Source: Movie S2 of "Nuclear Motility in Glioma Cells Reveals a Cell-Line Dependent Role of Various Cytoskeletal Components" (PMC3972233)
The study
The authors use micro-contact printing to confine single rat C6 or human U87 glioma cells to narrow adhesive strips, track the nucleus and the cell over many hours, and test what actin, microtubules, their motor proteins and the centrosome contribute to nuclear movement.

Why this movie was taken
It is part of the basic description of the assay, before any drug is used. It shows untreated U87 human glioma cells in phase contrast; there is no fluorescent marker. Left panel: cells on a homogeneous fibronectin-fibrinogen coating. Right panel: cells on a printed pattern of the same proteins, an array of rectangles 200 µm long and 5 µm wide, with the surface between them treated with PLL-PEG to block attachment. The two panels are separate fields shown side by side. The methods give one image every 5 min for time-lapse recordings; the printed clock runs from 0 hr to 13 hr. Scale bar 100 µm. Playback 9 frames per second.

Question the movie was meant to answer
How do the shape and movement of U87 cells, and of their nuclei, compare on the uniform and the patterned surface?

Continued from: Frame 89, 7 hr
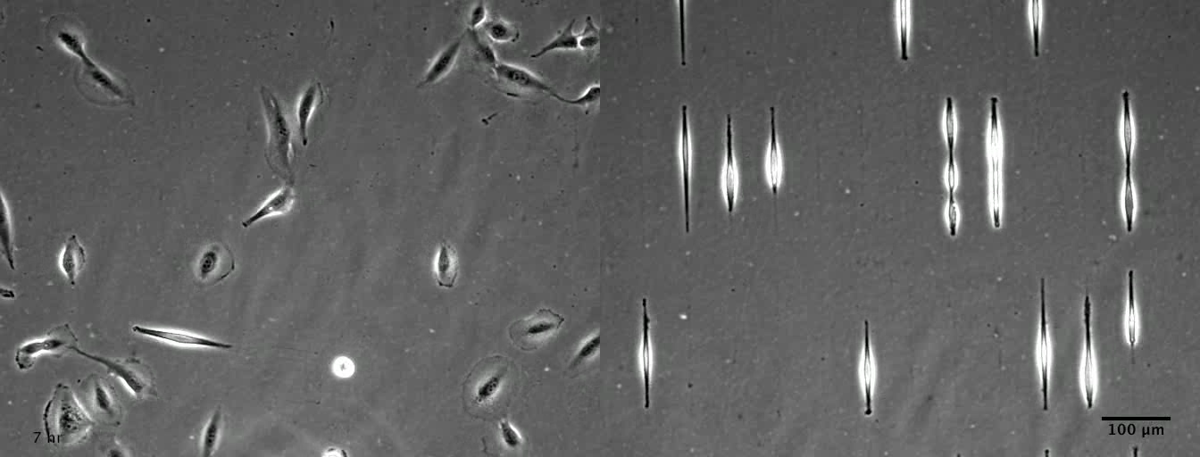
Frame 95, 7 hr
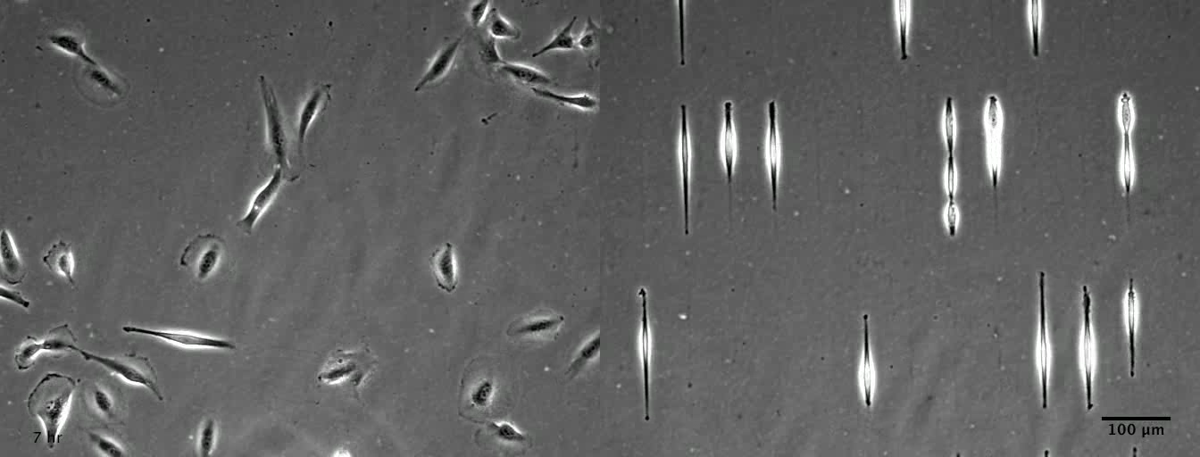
The rounded cell on the uniform coating has most likely divided. It elongated into a bright, two-lobed body within about 10 minutes, as expected of anaphase and cytokinesis, then blebbed and flattened into a ragged, spread patch. That recovery argues against detachment or death, although two separate daughters are still not clear. A small spindle there also contracted and only partly respread.

On the strips, the middle cell of the left upper trio continued its reversal: its body advanced fairly steadily by about 50 µm while its front, near the strip end, gained only 15–20 µm and its rear withdrew. The nucleus is again probably catching up with a stalled front.

Both two-cell strips shortened from the same end: the daughters from about 205 to 150 µm, leaving a retraction fibre, and the right-hand shared-strip pair from about 190 to 135 µm, its bodies parting and then merging again. Contact thus does not stop the contraction of the outer process. Two other strip cells instead regrew lower processes, with little body movement.

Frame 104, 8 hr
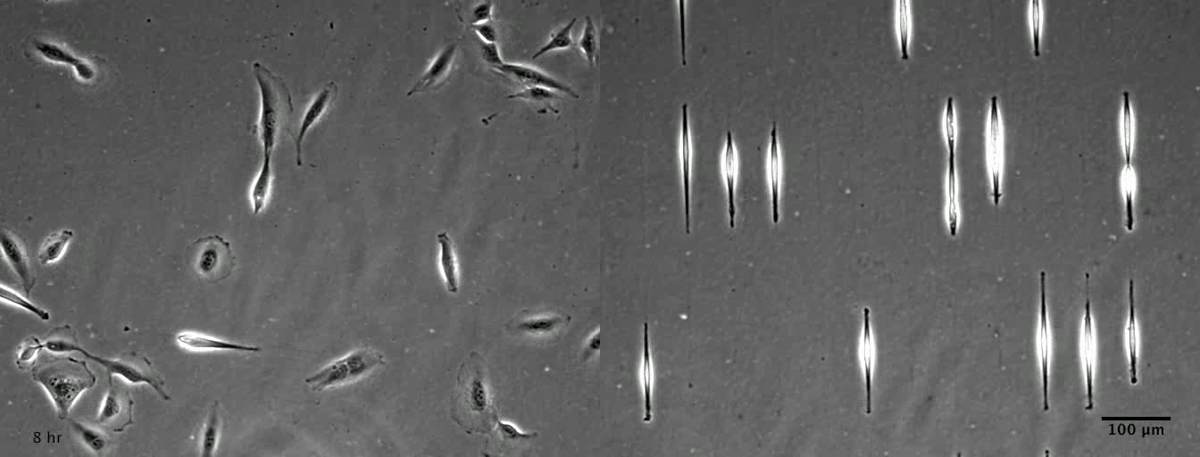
The middle cell of the left upper trio has turned round again, in the same order as before: new front, then release, then body. It grew a lower process by about 65 µm along its own retraction fibre while its old front still held, apart from one brief slip. Only then did the upper end let go, and the body has so far moved about 30 µm. The same order at both strip ends shows that the opposite process is in place before adhesion fails. A stalled front may favour that switch, but some cells have turned short of a strip end.

The lower-left cell turned as well: it lost its upper process twice, regrowing only part each time, while its body slid about 40 µm toward a fixed lower tip, which again suggests pull from contraction or internal motors.

The daughters merged in outline, then refilled their strip with a clear constriction between them; the right-hand shared-strip pair re-extended, then shortened.

On the uniform coating, the ragged post-mitotic patch became one elongated body, apparently containing two nuclei: failed cytokinesis or overlapping daughters. The leading end of a long spindle recoiled by about 70 µm between two images, so an established front can fail abruptly without a strip. A fan-shaped cell contracted and respread.

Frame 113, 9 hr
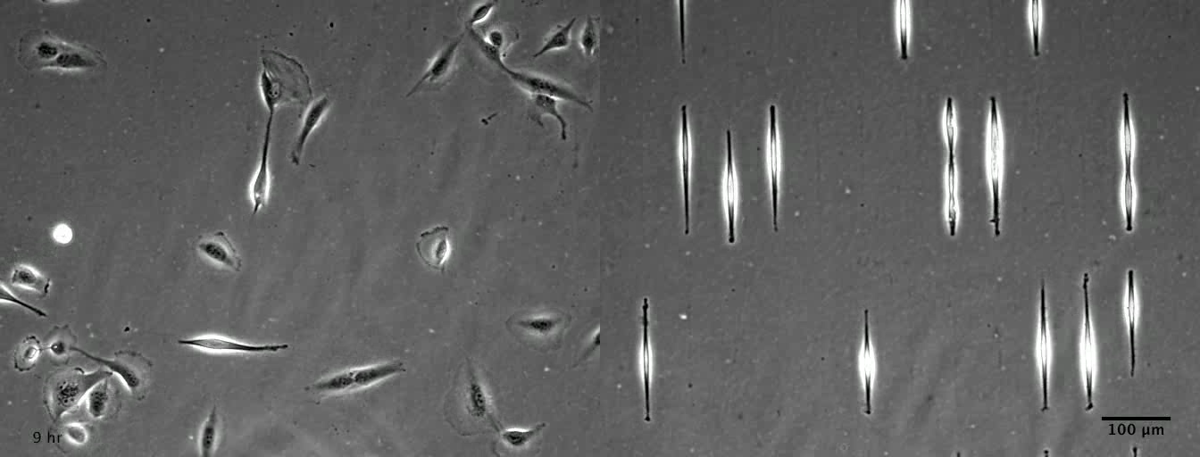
The end cell of the lower-right trio has moved in the order seen earlier: its upper process first reached the strip end, its lower process then snapped in, and its body travelled about 45 µm toward the stalled front as a new rear process regrew. Its middle neighbour regrew its upper process along a retraction fibre that was still visible, which fits fibre guidance, although the adhesive strip marks the same path. In the left upper trio, the middle cell's body moved about 35 µm down while its front gained only about 20 µm before the strip ended. The right-hand cell lost its lower process, then regrew it and extended upward until it was nearly strip length. The lower-left cell completed another turn, its body moving about 20 µm up after its lower tip let go.

The daughters parted abruptly to a faint link, then knobbed processes restored contact within about 25 minutes. The right-hand shared-strip pair slowly refilled its strip.

On the uniform coating, one spindle collapsed within minutes and respread as a fan. A small cell rounded into a sphere between two images: mitotic entry or detachment. The apparently binucleate cell lengthened without separating.

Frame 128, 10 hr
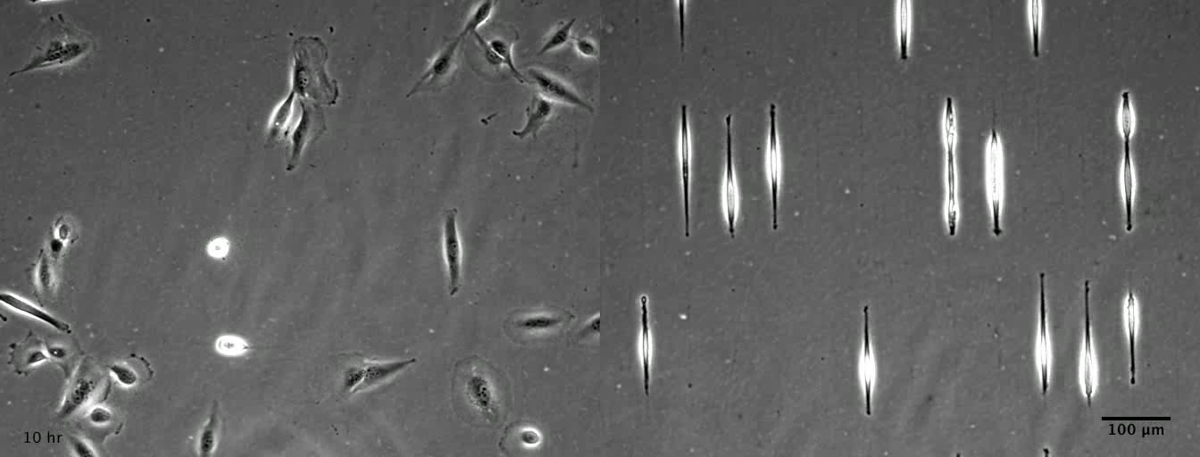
The sphere that formed on the uniform coating was most likely in mitosis: after at least 45 minutes round, it elongated, then within about 10 minutes flattened into two small touching bodies, probably daughters. Two neighbours have now rounded up. One turned from flat to blebbing to spherical within about 20 minutes, perhaps entering mitosis; the other, a spindle, drew in both ends, so contraction or detachment is equally possible. A linked cell's body moved about 110 µm toward its fan-shaped neighbour, so long travel does not require confinement.

On the strips, behaviour has diverged. The lower-left cell and the right-hand cell of the lower-right trio still turn about every 35–40 minutes. By contrast, the left cell of the upper-left trio fills its strip and moved its body less than 10 µm, probably because both ends stay anchored. The right-hand cell of that trio collapsed from roughly 200 to 90 µm, then regained about 175 µm within some 10 minutes. The middle one regrew an upper process by about 50 µm with its body nearly still, so protrusion alone does not immediately drag the nucleus. The daughters again sprang apart and reconnected within about 10 minutes, and the right-hand shared pair lost its upper end late, leaving a retraction fibre.

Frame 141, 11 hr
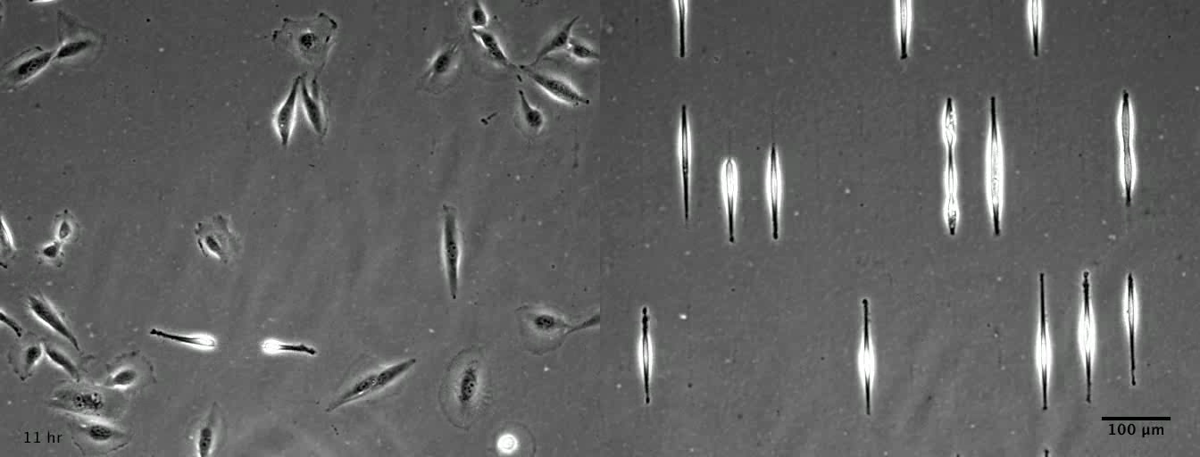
One of the rounded cells on the uniform coating, probably the former spindle, has divided. It became two-lobed, both ends sent dark processes outward along one line, and the pair reached about 230 µm before the bodies parted between two images. This repeats the strip division, so opposing daughter traction does not require confinement; retraction fibres from the former spindle may have guided its axis, as they do in other cultured cells (PMC7614879). The other sphere stayed round for about 45 minutes with a small dark centre, briefly elongated, then respread as one flat cell, so mitosis without completed cytokinesis remains possible. A third, near the lower edge, has rounded fully; its fate is open. A fan-shaped cell broke from two linked spindles.

On the strips, the middle lower-right cell moved its body about 50 µm toward a nearly stalled upper tip; its lower process drew in by about 35 µm and regrew, so rear retraction may have helped internal transport. The lower-left cell lost its upper process, regrew it, then released below and turned again. The right-hand shared pair refilled its strip along its fibre in about 35 minutes. The daughters drew apart to a thin link, then merged in outline as their lower end withdrew.

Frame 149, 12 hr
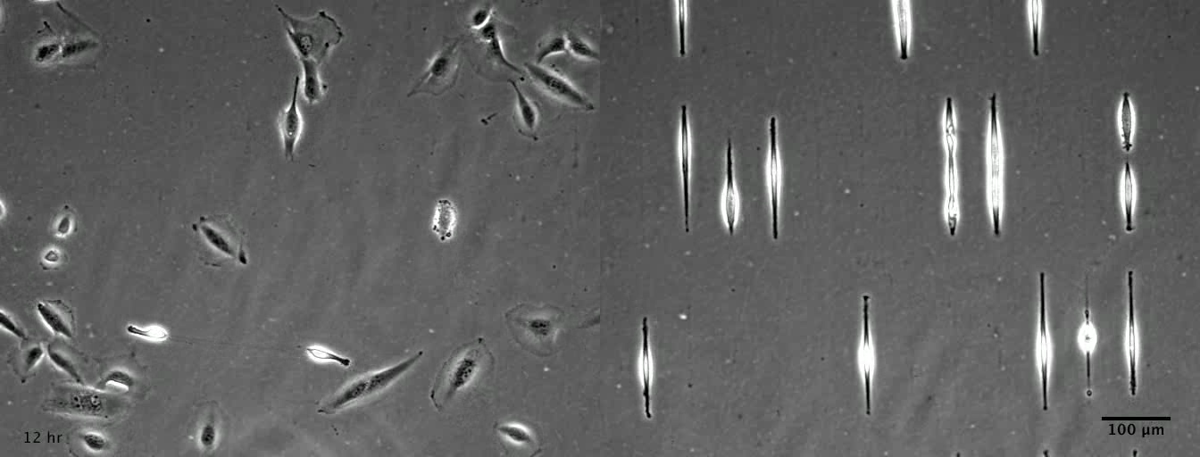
The middle cell of the lower-right trio has probably entered mitosis: it drew in both ends and, over about 15 minutes, became a sphere tethered by retraction fibres, with a small dark centre. This resembles the earlier dividing strip cell, although detachment would look similar for now.

Release and fibre-guided regrowth continue around it. Its right-hand neighbour lost its upper process, then regrew it along the fibre to the strip end. The middle cell of the left upper trio shed its rear and moved its body about 35 µm into the strip end; it then pushed a process some 60 µm back along its fibre while its old front held. This is how its earlier reversals began. The daughters refilled their strip, sprang apart, touched and parted again.

On the uniform coating, the divided spindle's daughters travelled apart, widening their gap from about 65 to 200 µm, so directional movement there does not require a strip. The sphere near the lower edge respread as one cell, giving no evidence of division. A spindle shortened, then became a blebbing, rounded cell: mitosis or death.

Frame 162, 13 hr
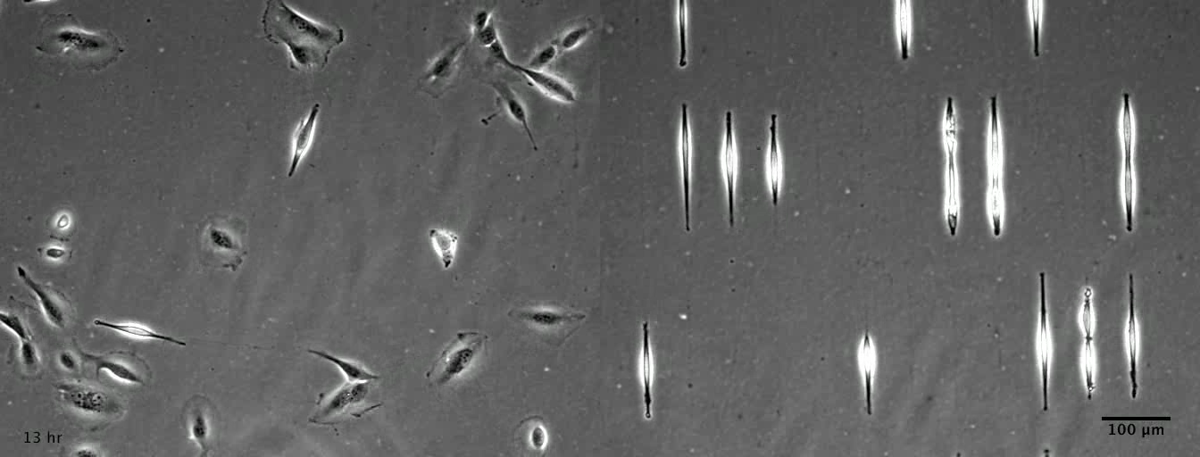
The rounded strip cell in the lower-right trio has divided along its strip. It stayed spherical for at least 30 minutes, lengthened, then became two lobes with blebbing outer ends. As in the earlier division, adhesive confinement probably helps set the separation axis.

In the left upper trio, the middle cell completed another of its repeated turns: its old front let go after the new process had formed, and its body moved about 60 µm. The right-hand cell lost its upper process, carried its body to the lower strip end, then regrew upward before releasing below and reversing. Both support new front first, then release, then nuclear transport. The lower-left cell and the end cell of the lower-right trio each turned again, while the left trio cell still fills its strip with its body nearly motionless. The older daughters regained contact and refilled their strip.

On the uniform coating, the blebbing cell respread into a spindle, then contracted again, so neither mitosis nor death is supported so far. A daughter of the divided spindle touched a large cell, which withdrew its far end, perhaps a contact response. Cells there change direction and shape freely; strip cells cycle back and forth along one axis until they fill the strip, divide or lose a hold.

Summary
U87 glioma cells move by coupling protrusion, adhesion and contraction, and the cell body follows only loosely. At 0 hr, cells on the uniform coating had mixed shapes and random orientations, while strip cells were aligned spindles. On the strips, many single cells then oscillated along one axis. A front stalled, a process grew out behind, the old front snapped in, probably as actomyosin tension broke integrin adhesions, and the body moved the other way. Full cycles took about 65–130 minutes in most oscillating cells and two to four hours in two others, with body excursions of roughly 25–130 µm. Bodies often slid 25–60 µm toward stalled tips. The force behind this is unknown without motor labels or perturbation.

One strip cell rounded at about 2 hr and was clearly two daughters by 3–4 hr; another divided along its strip at 12–13 hr. On the uniform coating, cells turned, fanned out, contracted and respread, and a few probably divided. Several rounded cells respread without visible division.

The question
Largely answered for shape and for movement of the cell body. Strip cells stay narrow and aligned, whereas cells on the uniform coating range from spindles to fans and turn freely (compare 0, 2, 6 and 13 hr). Confinement turns movement into repeated back-and-forth travel: the most regular strip cells turned one to one and a half times per hour, for example the lower-left cell throughout. Five uniform-surface cells that could be followed for 6–13 hr showed no comparable rhythm, a small sample. Oscillation is not universal on strips: the left cell of the upper-left trio stopped after about 6 hr, when it spanned its strip. The nucleus is inferred from the bulge; in the study's close-up movie of strip-bound U87 cells it lies there. Long travel and sudden release also occurred on the uniform coating (5, 8 and 9–12 hr), so neither is unique to strips.

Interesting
1. Turning may be a built-in cycle rather than a response to the strip end. In most turns a new process was in place before the old front let go, and some cells turned 40 µm or more short of the end. MDA-MB-231 cells on short lanes also move quasi-periodically, but turn after their front meets the end (PMC7153896). Whether such reversals are a deterministic oscillation or random switching is debated (PMC11062138). Moderate confidence; image Rac activity and paxillin, varying strip length.

2. Spanning the strip may stop the oscillation. Bodies of the two most persistent strip-filling cells moved little in the last hours, probably because both ends were anchored. Low to moderate confidence, since few cells did this; cut one end with a laser, or use longer strips.

3. Daughters on a strip stay coupled. The first pair repeatedly sprang apart and reconnected, and filled the strip together at 13 hr. Strip geometry may simply trap them, or adhesion may hold them. The contact is certain, the cause is not. Test longer strips, cadherin blockade and a midbody marker.

